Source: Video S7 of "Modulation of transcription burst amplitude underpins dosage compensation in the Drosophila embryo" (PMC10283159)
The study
The authors film transcription of four X-linked genes (sog, gt, hnt, mew) live in male and female Drosophila embryos and use modelling to compare transcription between the sexes and across each gene's expression domain. Each embryo is sexed by PCR after imaging.

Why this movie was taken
It is the representative movie for hnt (hindsight) in one sex, probably male. The embryo carries one copy of hnt with 24 MS2 loops in its 5' UTR. MCP-GFP (green) binds the loops in new RNA, so a bright green spot in a nucleus marks a site of active transcription; its brightness reflects the number of transcribing polymerases. His-RFP (magenta) labels nuclei and chromosomes. Single panel, dorsal view, maximum intensity projection, 40x objective, nuclear cycle 14. The caption gives 24 s per frame; the printed clock runs 0:00:00 to 1:00:50 over 147 frames (about 25 s each). Scale bar 30 µm.

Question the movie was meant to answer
When and where do hnt transcription spots appear in the nuclei, and how does their brightness change over time?

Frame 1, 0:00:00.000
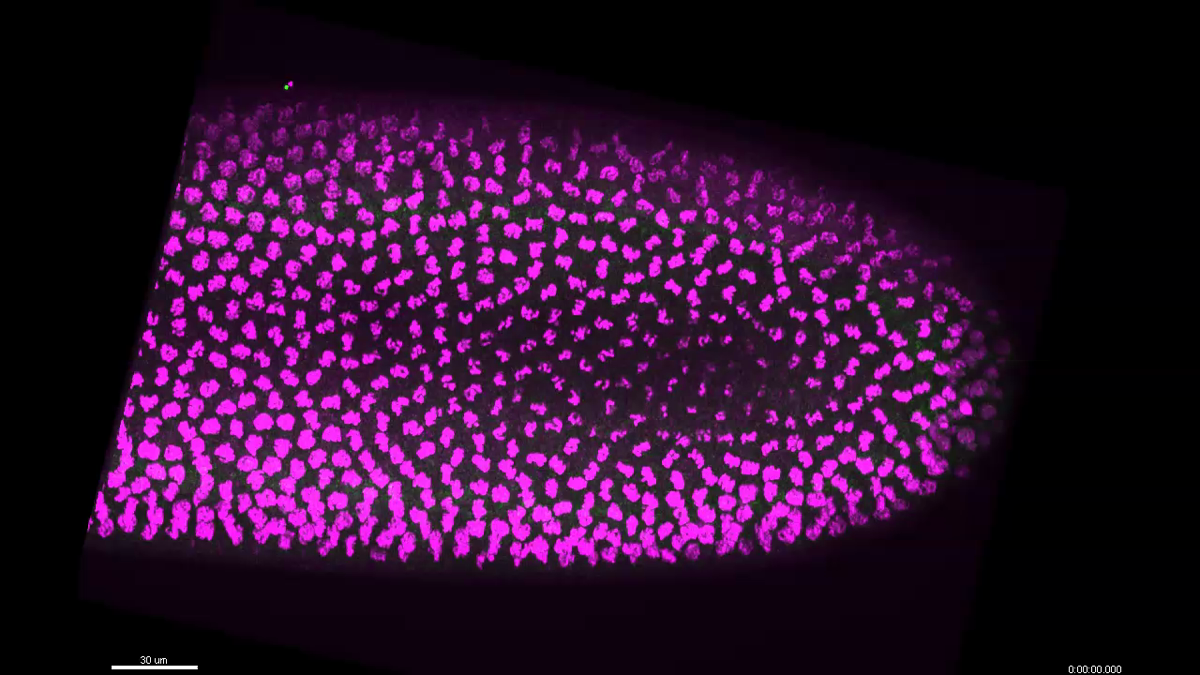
This is a syncytial Drosophila embryo seen from its dorsal side: thousands of nuclei share one cytoplasm just beneath the surface and have been dividing almost synchronously on maternal supplies. After the thirteenth division they enter the long interphase of cycle 14, when membranes enclose them as cells and zygotic transcription rises broadly. Hnt is a zinc-finger transcription factor that the future amnioserosa needs for germ-band retraction. Earlier work shows that peak dorsal BMP signalling, through Smads and zen, switches hnt on in a narrow dorsal stripe. Because hnt is X-linked, a male has one copy and a female two, so the study asks whether the output per copy differs between the sexes. Here MCP-GFP on the 5' MS2 loops reports polymerases on the single tagged copy.

The nuclei are now in mitosis, most likely the thirteenth. His-RFP shows compact, irregular chromosome clumps, many of them bar-like or notched as if near metaphase, while nuclei toward the cut-off end and at the visible pole look rounder and grainier, so probably slightly out of step. No nucleus carries an MCP-GFP spot, as expected when condensed chromosomes are not transcribed; the protein gives only a faint haze between them. Any hnt activity must therefore start afresh after division.

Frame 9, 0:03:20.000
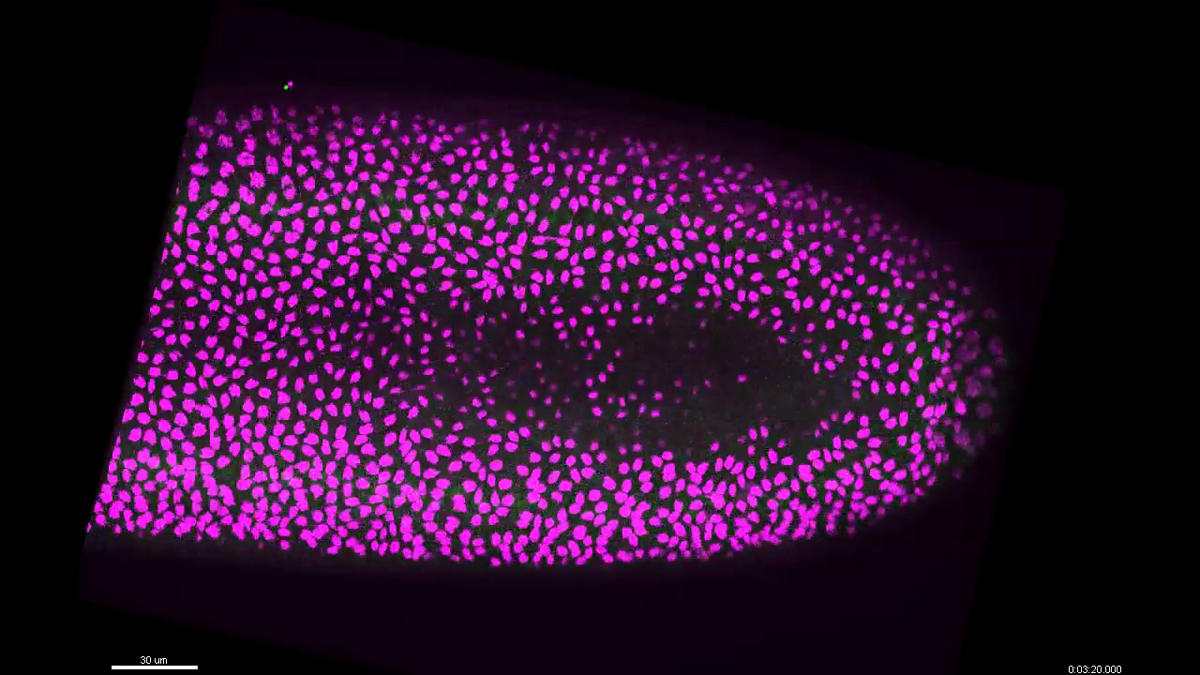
The syncytium completes its thirteenth division over most of the visible surface, giving the daughter nuclei that will enter cycle 14. For over a minute the chromosomes stay in metaphase-like clumps. Separation then starts near the visible pole between 1:40 and 2:05 and sweeps toward the cut-off end, which it is only now reaching at 3:20, where the last large, ragged clumps remain. This is about 210 µm in little over a minute, roughly 3 µm per second. Small, smooth His-RFP bodies, many still in pairs, fill the rest of the field. This order fits the mitotic waves known in fly embryos, in which Cdk1 activity sets the timing and APC/C then triggers sister separation. The round nuclei at the pole tip barely change, so they may be pole cells on their own cycle.

The daughters remain compact and show no MCP-GFP spot, so hnt is not detectably transcribed yet. Many nuclei in the central strip facing the objective fade from view around anaphase, probably because they leave the imaged depth, so early hnt spots there could be missed.

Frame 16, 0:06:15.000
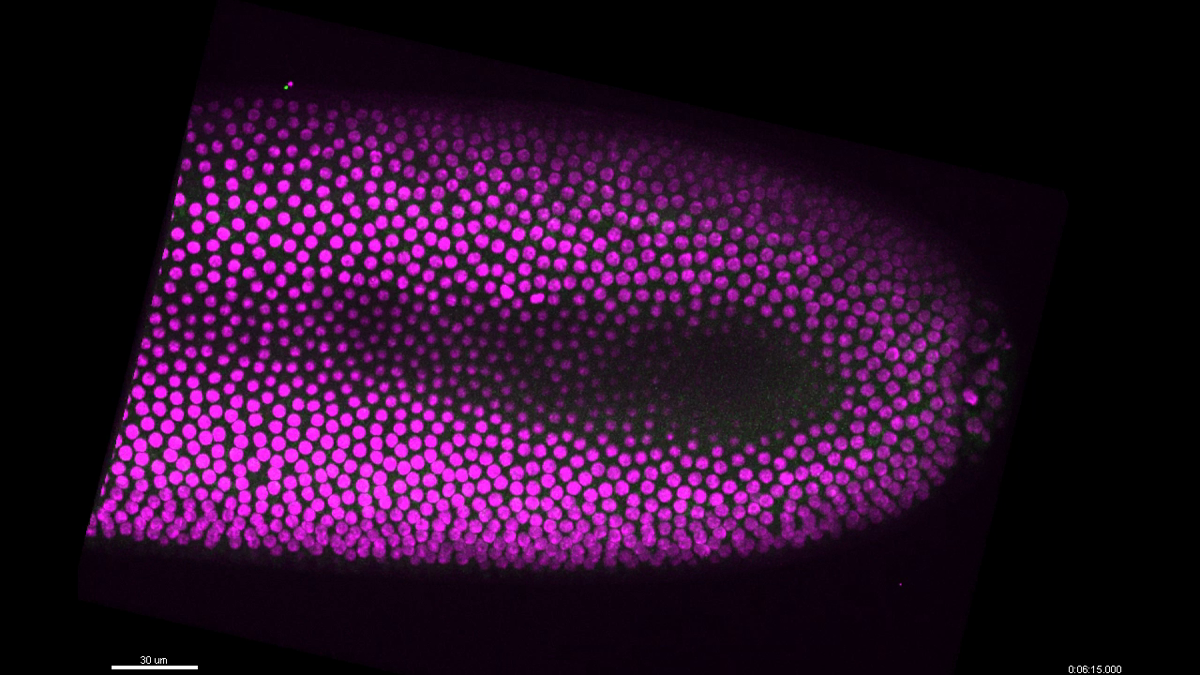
The embryo leaves mitosis 13 and builds the interphase nuclei of cycle 14. The last ragged clumps, near the cut-off end, become smooth, compact bodies by about 4:10. By 5:00 nearly all nuclei are round, and they then swell. By 6:15 those nearer the visible pole have paler, grainier His-RFP than many still-dense nuclei at the cut-off end, so decondensation probably follows the order of the mitotic wave. Falling Cdk1 activity would allow envelope reassembly and nuclear import. The tilted sister pairs also settle into an even lattice, probably spaced by their centrosomal microtubules and actin.

Not every division succeeds. At the edge of the central strip, two chromosome masses that failed to split while their neighbours did round up as single, oversized, very bright nuclei by 5:00.

No sustained MCP-GFP spot appears, so hnt remains undetectably transcribed even where chromatin has opened: leaving mitosis is not enough, and Smad and Zen input may still be too low. Nuclei of the central strip return as small, dim discs, supporting partial loss from the imaged depth; the area nearest the pole remains nearly blind. At the pole tip, irregular, bright nuclei fit pole cells on a separate cycle.

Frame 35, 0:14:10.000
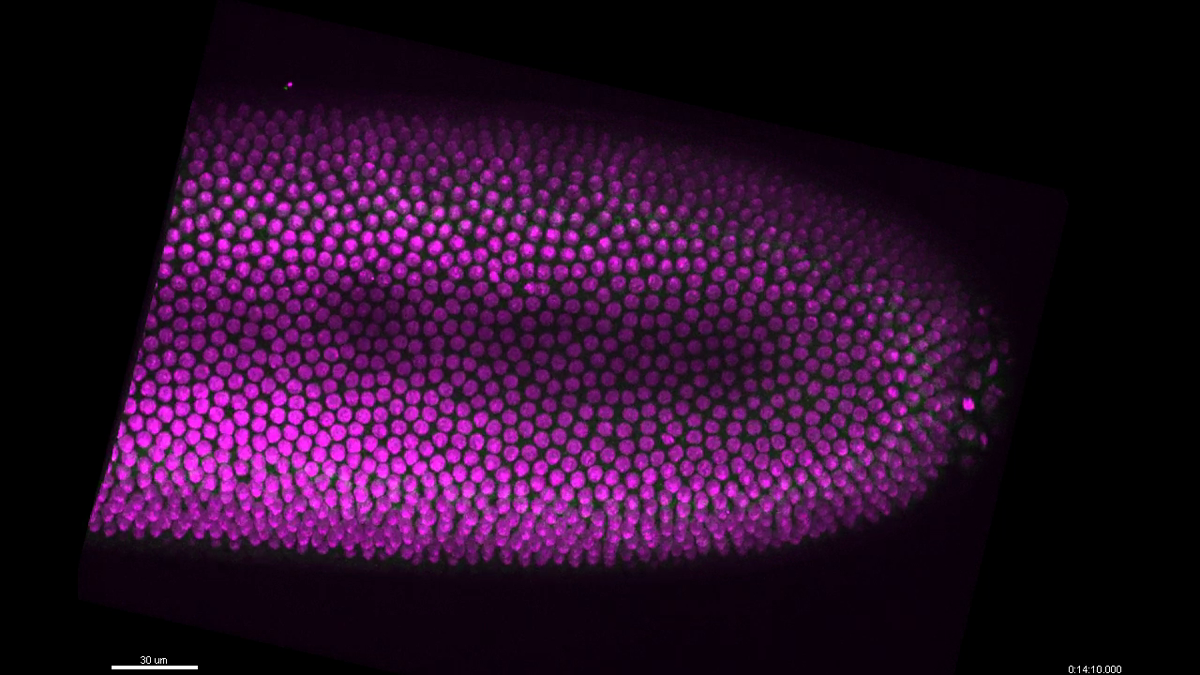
The embryo settles into cycle 14 interphase, yet hnt stays silent. Its nuclei keep swelling and loosening their chromatin: smooth, dense His-RFP discs become larger and mottled, with brighter foci in many flank nuclei that probably mark clustered heterochromatin. At the flank edges, nuclei seen side-on look elongated, fitting the apical-basal lengthening that accompanies early cellularization.

Nuclei of the central strip enlarge into view from the sides of the blind area inward, filling it by about 11:40, probably as they swell and extend into the imaged depth. Their lack of sustained MCP-GFP spots is now more informative: open chromatin alone does not start hnt, perhaps because Smad signalling and Zen have not yet reached their required levels. The haze along the flanks is diffuse MCP-GFP, not transcription.

The two oversized, bright nuclei at the edge of the strip stay condensed while their neighbours swell, then shrink, and by 14:10 are only small, faint remnants. Because their chromosomes failed to split in mitosis 13, they are probably dropping into the yolk, a known way of discarding damaged nuclei.

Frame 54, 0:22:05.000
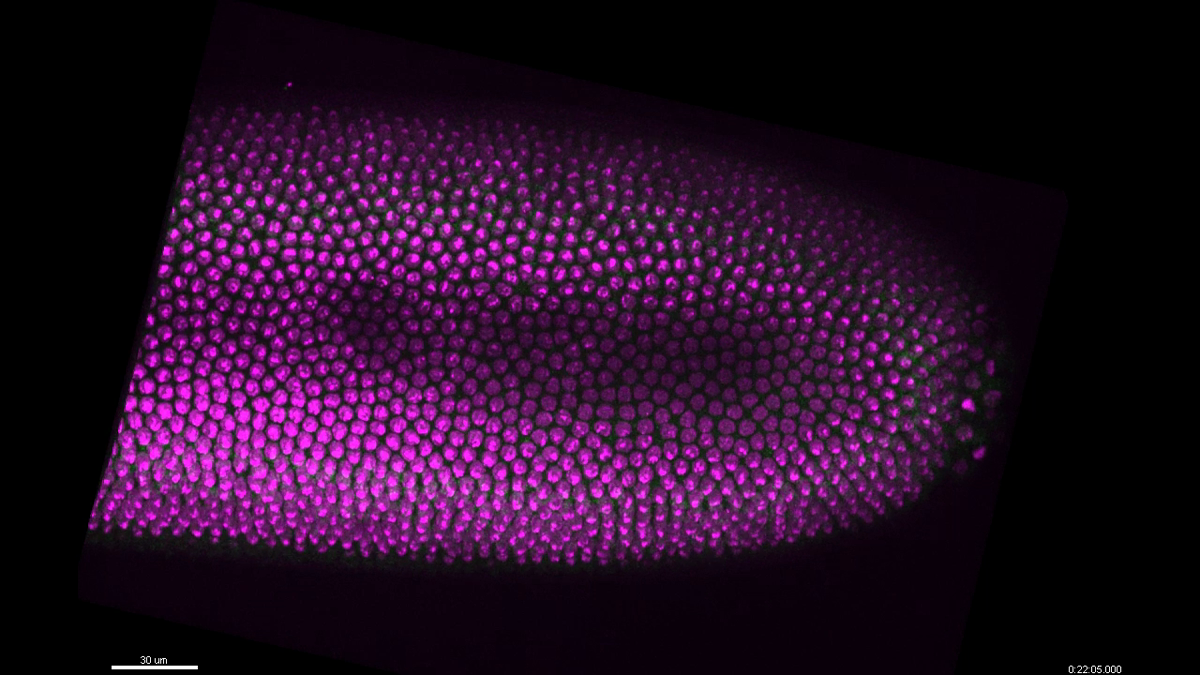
The embryo reorganizes its nuclei for cellularization while hnt stays silent. Flank nuclei stop looking like filled discs: from about 18:20, and strongly by 22:05, their His-RFP gathers into one or a few intense patches within a paler, narrower nucleus. This fits pericentromeric heterochromatin merging into a chromocenter, which in fly embryos sits at the apical end of each nucleus as it lengthens. Nuclei of the central strip near the cut-off end acquire similar foci, while those farther toward the visible pole remain nearly even discs. They may mature later, but their apical ends may also still lie outside the imaged depth.

No sustained MCP-GFP spot appears, even about 18 minutes after division. The delay is too long to be only the time polymerase needs to reach the 5' loops, so initiation is probably what is missing, perhaps while Smad and Zen input builds. Spots near the tops of the central-strip nuclei could still escape detection.

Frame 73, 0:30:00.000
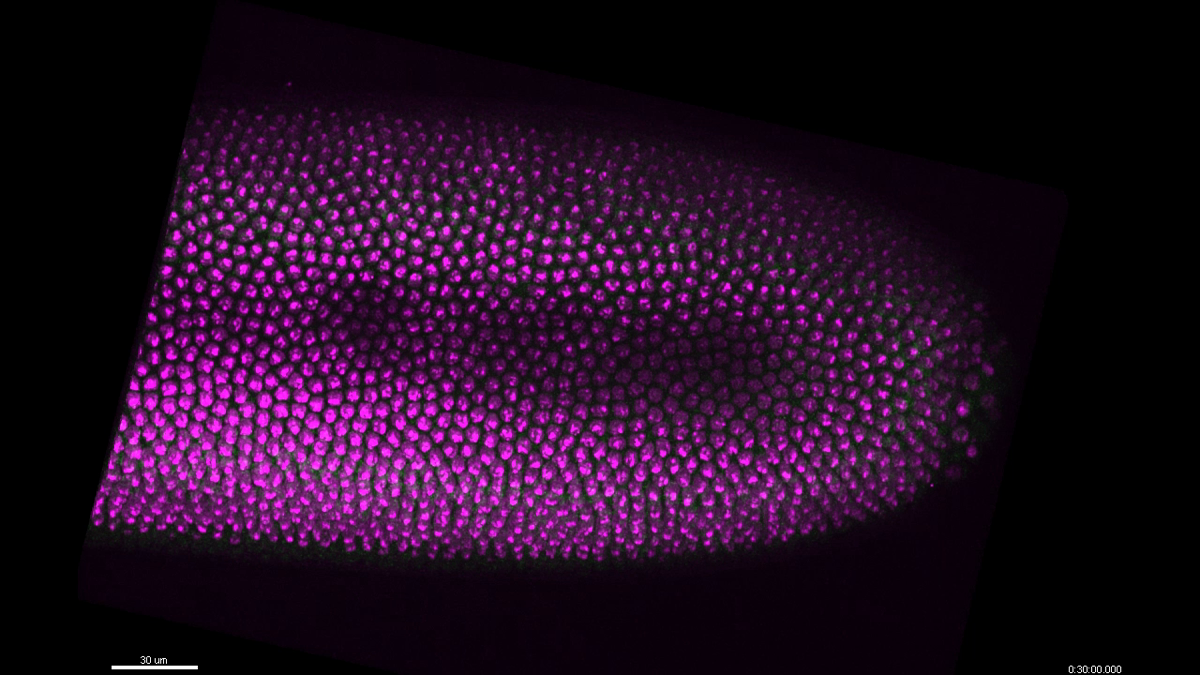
The embryo carries its nuclear reorganization into the central strip facing the objective, and hnt remains silent across the visible surface. Strip nuclei that were nearly even discs gradually gain intense His-RFP patches inside paler, slightly narrower outlines, first toward the cut-off end and by 30:00 more weakly toward the visible pole. They now resemble the flank nuclei, which fits chromocenters forming as nuclei lengthen during cellularization. Their earlier evenness was therefore temporary, through later maturation, their apical ends entering the imaged depth, or both.

No sustained MCP-GFP spot appears about 27 minutes after division, and with chromocenters now visible in many strip nuclei, missed depth is a weaker explanation for the silence. The flank haze remains diffuse. Known dorsal patterning suggests a reason for the wait: Sog carries BMP ligand toward the midline, and in live embryos Smad signalling starts broad and weak, then refines 20-30 minutes later into a narrow, intense dorsal peak [PMC11381920]. These nuclei may still be below hnt's threshold, though neither Smad nor Zen is labelled here.

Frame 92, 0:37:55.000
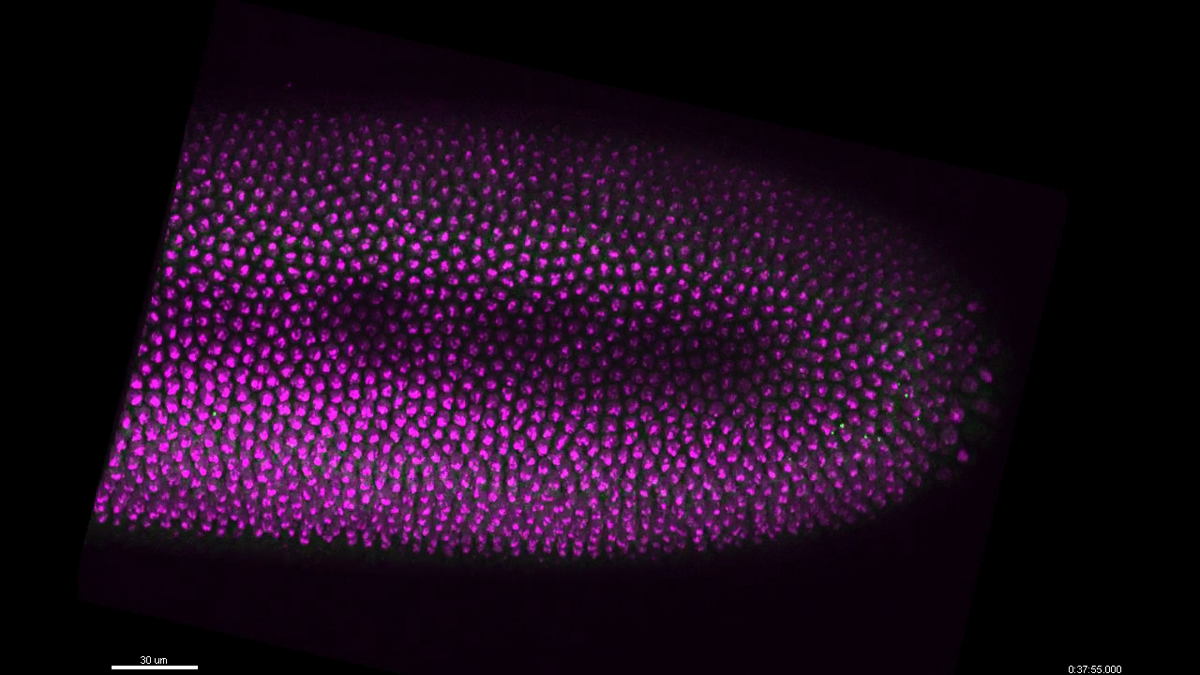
Hnt transcription begins in this interval, in only a few nuclei. The first clear MCP-GFP spot appears at about 34:35, some 31 minutes after division, in one nucleus beside the central strip. It is gone by 37:55, so this copy probably fired a single burst of about three minutes and fell silent. Nuclei near the visible pole start at about 35:50 and number about seven by 37:55, while their neighbours stay dark. A lone flank nucleus nearer the cut-off end starts at about 36:15 and brightens for about a minute, as polymerases accumulate on its single tagged copy. This scattered start fits a switch crossed nucleus by nucleus, perhaps as Smad and Zen input nears threshold and promoters fire by chance.

All the spots along the trunk lie to one side of the central strip. That strip is probably only the part of the embryo at the edge of the imaged depth, with the true dorsal midline tilted to one side, so its silence says little about hnt. The polar cluster could instead reflect a separate terminal input. Nuclei elsewhere continue to narrow around compact His-RFP patches, as expected for ongoing cellularization.

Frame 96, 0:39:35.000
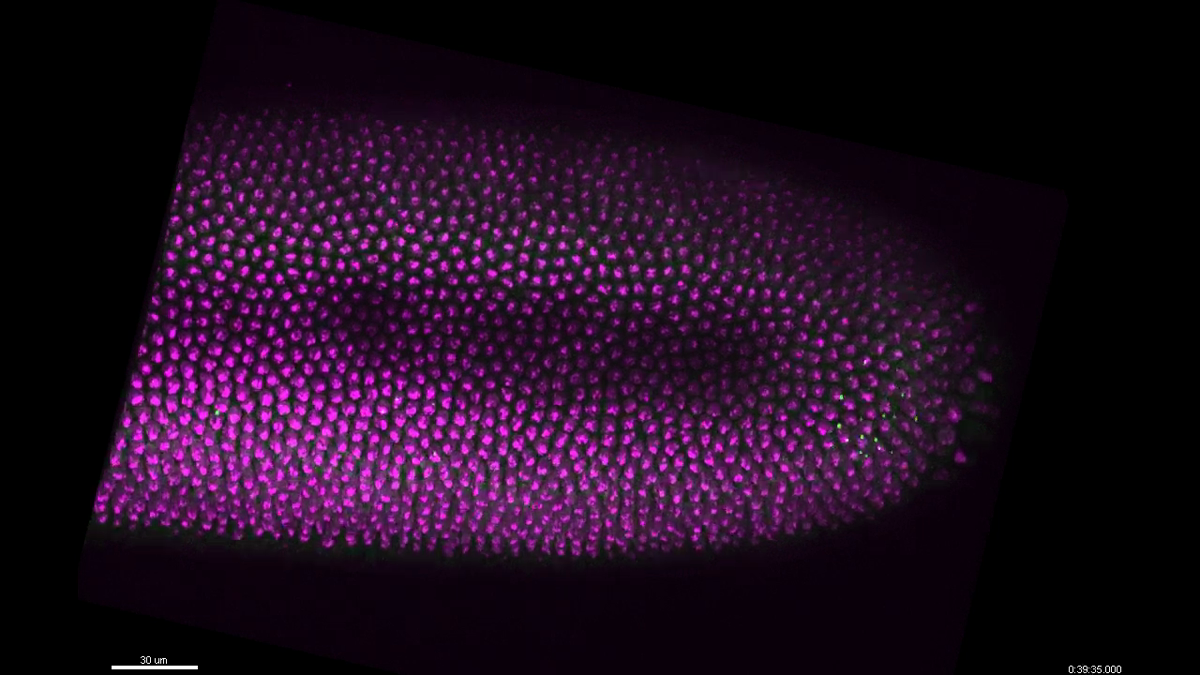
More nuclei switch hnt on, mainly next to those already active. The cluster near the visible pole roughly doubles, from about seven to about fifteen nuclei with MCP-GFP spots. Its brightest spot persists, so polymerases are probably still loading, although the 5' loops keep each transcript visible while it is elongated, so a single burst could also last this long. Spots of unequal brightness beside dark neighbours again suggest that each copy starts at its own time, even where inputs are similar.

The isolated flank nucleus keeps its spot, and about half a dozen fainter ones appear between it and the cluster, two of them in place since about 38:20-38:45 and the others only near the end. Together they roughly trace a line along the embryo's long axis. This favours a tilted dorsal midline, where Smad input would peak, over a purely terminal trigger, though a polar input could still explain why the cluster leads. The rest of the surface stays silent, and His-RFP organization barely changes.

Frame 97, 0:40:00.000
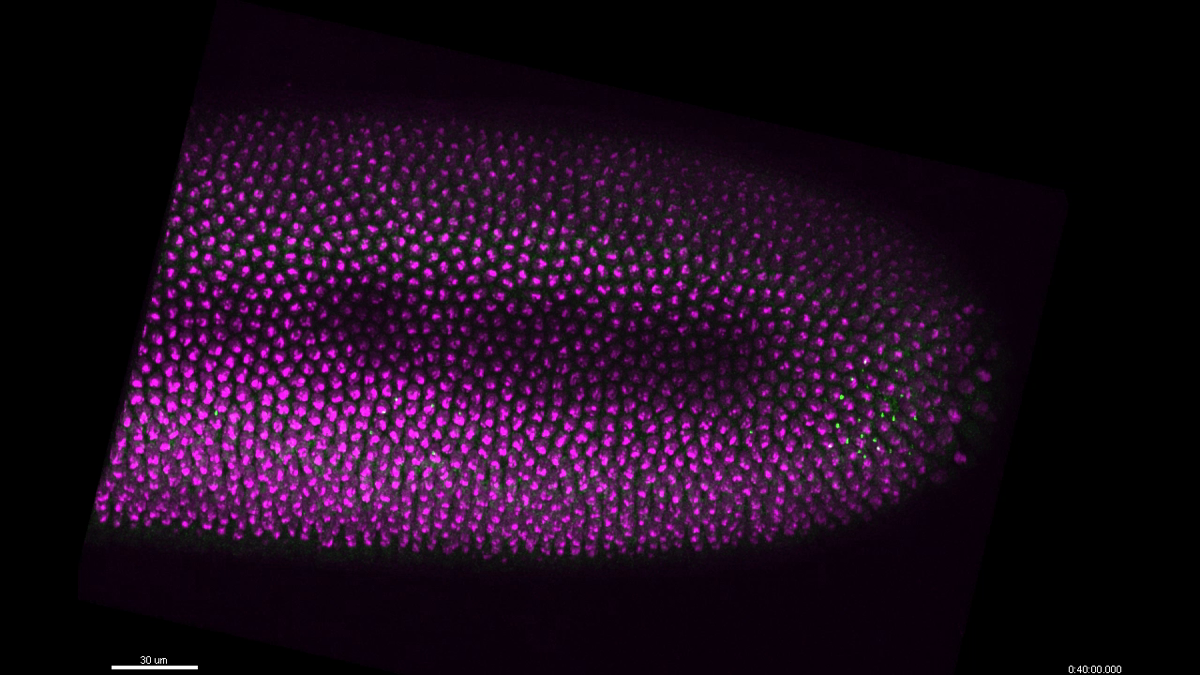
The embryo keeps recruiting nuclei into hnt transcription, both in the polar cluster and along the flank. The cluster now has just over twenty MCP-GFP spots, and its earlier bright ones persist. Along the flank, the isolated active nucleus and about six others between it and the cluster carry spots, all already faintly present at 39:35. The crisper current image probably explains much of the apparent gain and brightening, so the step from the previous moment should not be read as a sudden wave of initiation.

Weak spots fit copies carrying only a few polymerases. At typical fly elongation rates, roughly 2-3 kb per minute, polymerase would need about half a minute to transcribe the 5' loops, so these copies may have started very recently. The flank spots spread over several nuclear rows with dark neighbours, as expected if Smad and Zen input rises across a band and each copy responds by chance. In earlier hnt recordings, stronger BMP input made the promoter switch on more often rather than load polymerase faster [PMC7527239]. His-RFP shows no clear change in nuclear organization.

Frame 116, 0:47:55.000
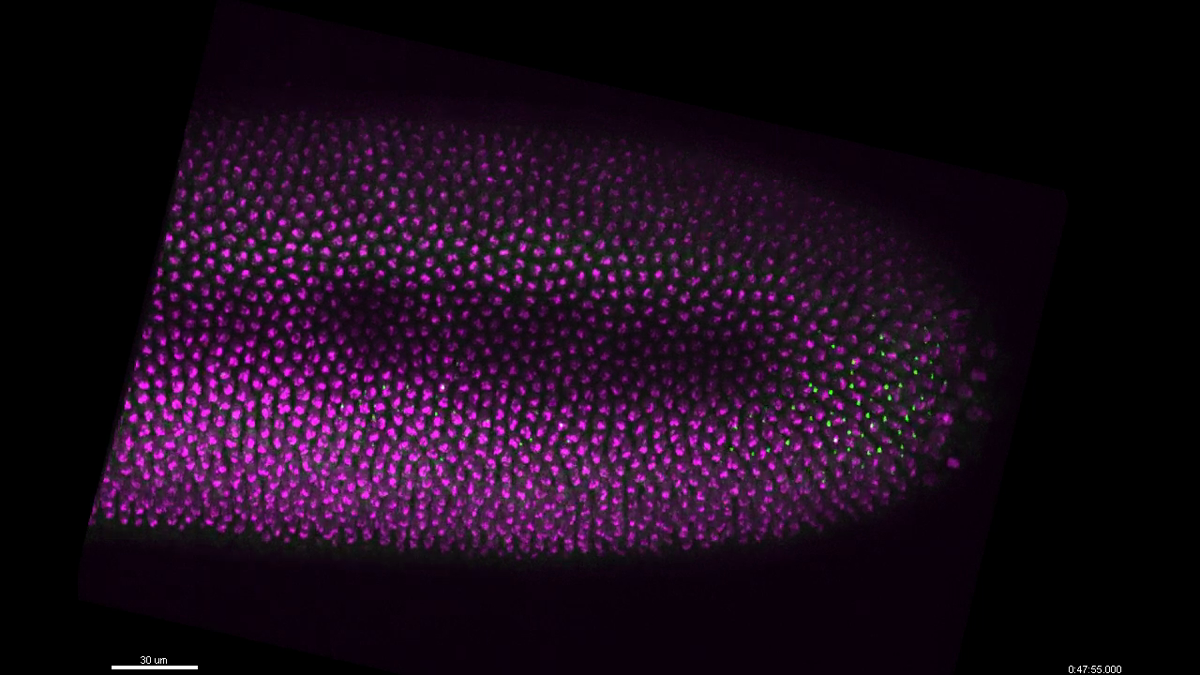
The embryo consolidates one strong hnt domain near the visible pole, while flank activity grows but stays sparse. The polar cluster rises from just over twenty MCP-GFP spots to about fifty by 45:00 and over fifty-five by 47:55, filling inward between active nuclei and spreading away from the pole and across the line of the dim strip. Most nuclei inside it now carry a spot, many of them bright, so initiation has become frequent enough to keep polymerases on most copies.

Flank spots roughly triple, from seven to about twenty, but are fainter and scattered, and a typical one lasts only about five minutes. The first isolated nucleus was an exception: its spot stayed bright until about 45:50, then dimmed to near the limit of detection, so it probably stopped initiating after some ten minutes.

The cluster may be a separate terminal domain, since hnt is also known from the midgut primordia [PMC6945037]. The flank line is better explained by BMP on a tilted midline. Since about 24:00, nuclei on its two sides have moved 4-5 µm toward it, and those near the pole about 12 µm away from the tip, matching the dorsal nuclear flow known before gastrulation [PMC1794437]. The bright, clumped nuclei at the extreme tip show no spots, fitting the transcriptional quiescence of pole cells.

